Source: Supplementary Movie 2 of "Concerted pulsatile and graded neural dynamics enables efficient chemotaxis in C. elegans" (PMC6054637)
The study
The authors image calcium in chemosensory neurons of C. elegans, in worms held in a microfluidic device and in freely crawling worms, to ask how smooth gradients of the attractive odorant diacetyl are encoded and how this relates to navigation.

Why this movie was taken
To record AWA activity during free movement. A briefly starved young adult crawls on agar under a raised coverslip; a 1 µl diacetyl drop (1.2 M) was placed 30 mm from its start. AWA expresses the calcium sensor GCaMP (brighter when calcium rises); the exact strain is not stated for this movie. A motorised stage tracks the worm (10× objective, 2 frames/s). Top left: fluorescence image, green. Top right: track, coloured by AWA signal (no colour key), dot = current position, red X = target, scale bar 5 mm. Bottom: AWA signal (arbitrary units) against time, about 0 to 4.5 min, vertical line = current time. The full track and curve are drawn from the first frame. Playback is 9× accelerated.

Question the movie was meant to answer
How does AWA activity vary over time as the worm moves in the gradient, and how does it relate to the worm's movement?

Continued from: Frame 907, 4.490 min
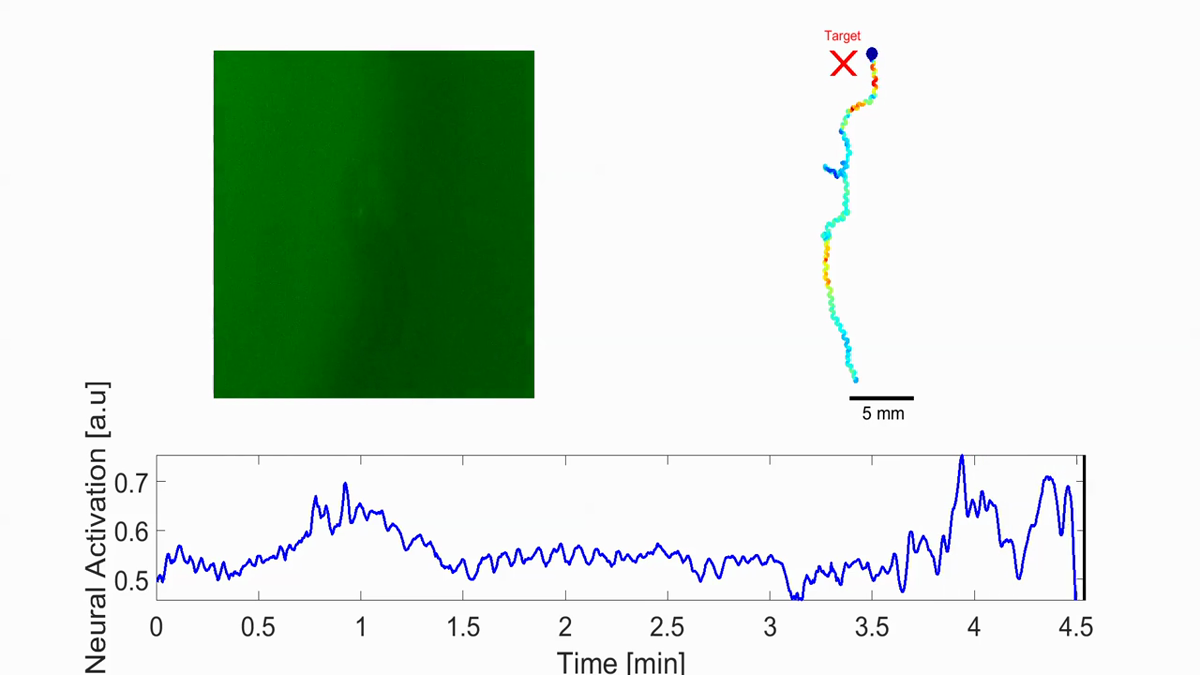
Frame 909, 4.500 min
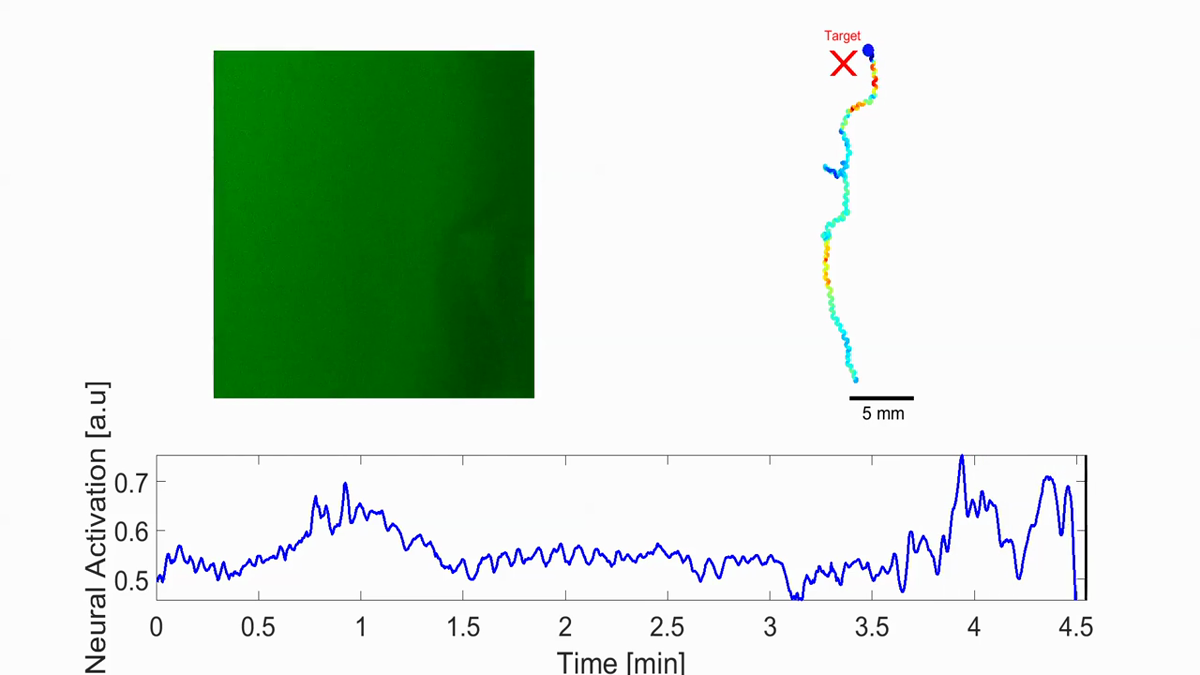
AWA can no longer be followed, so this last interval reveals nothing reliable about its activity. The soma spot is lost, only a faint, curved outline that may be the worm remains off-centre, and the calcium curve has already ended.

The plotted position shifts about 0.4 mm in roughly 0.6 s, several times faster than most of the earlier crawling, while the background edge and the faint outline move the opposite way across the field. The stage has therefore probably jumped away from the worm rather than followed a sudden burst of locomotion. Just before this, the soma was still close to the centre of the field, so the advance past the target was real crawling, but the plotted position can be off by a few tenths of a millimetre. The slight growth in distance from the target is within that error and is not evidence of falling odour.

The interpretable record thus ends with AWA pulsing on approach near the source. Whether AWA then adapted to a level odour, or fell silent and released a turn, remains untested.

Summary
AWA detects diacetyl at the nose. From other work, ODR-10 signalling opens TRPV channels, calcium channels amplify the response, and interneurons use AWA's output to bias runs and turns. Crawling changes the odour at the nose, so movement and sensation form a loop.

AWA began near baseline (0.5) while the worm already ran targetward. Its calcium rose from about 0.6 min as the run sped up to about 0.23 mm/s, peaked near 0.70 at 0.92 min, and returned to baseline by 1.4 min as progress stalled. The worm then backed up about half a millimetre from 1.36 min, bent deeply and advanced slowly while AWA only rippled. Near 3.06 min it reversed again, by about 1.1 mm, as AWA fell to the plot's lower limit, made an omega turn and resumed its approach. From about 3.65 min AWA produced larger pulses, reaching about 0.75 at 3.94 and 0.71 at 4.36 min, separated by a fall to 0.50. The worm passed about 2.2 mm beside the target; the final signal loss probably reflects focus, background or tracking failure.

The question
The movie answers this partly. AWA activity is episodic: two strong episodes during approach (0.97, 3.905 and 4.371 min) flank a long, quiet stretch. AWA falls while the worm is nearer the target than before (1.407 min), which argues against a simple concentration readout and fits adaptation to odour change. Restrained worms in the same study also pulse during a smooth ramp, every 40-50 s or so, so pulses do not require movement. The link to movement is loose: moment by moment, AWA hardly correlates with the speed of approach (r about 0.1), and the worm also approaches with AWA near baseline (1.764, 3.311 min). Both reversals come with falling or low AWA, whereas the dip near 3.65 min brings none. One worm, no measured odour at the nose and no manipulation of AWA leave causality and the exact encoding rule open.

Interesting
1. AWA ripples every 5-6 s during quiet crawling. Between about 1.6 and 2.2 min its peaks fall in step with the head cycle, when the front of the body leans toward the target; the match is lost later. This could be odour sampling or tilt of the rotating soma. Confidence is low. Ratiometric imaging with a calcium-insensitive protein, with and without odour and in *odr-10* mutants, would separate these.

2. AWA stays quiet for about two minutes despite nearly 8 mm of approach, then pulses more strongly near the source. Adaptation may set a threshold on odour rise that slow crawling fails to reach. The quiet stretch is clear; the cause is uncertain. Replaying fast and slow odour ramps to restrained worms, in wild type and adaptation mutants, would test it.

3. The two reversals differ in order. AWA falls for about 15 s before the first, which fits falling AWA releasing a reversal. At the second, most of the fall comes once the worm is already backing, which fits retreat lowering the odour. The order is fairly clear, its meaning is not, with one case of each. Brief optogenetic silencing of AWA during runs, with AIB and AVA imaging, would test whether the drop triggers reversals.

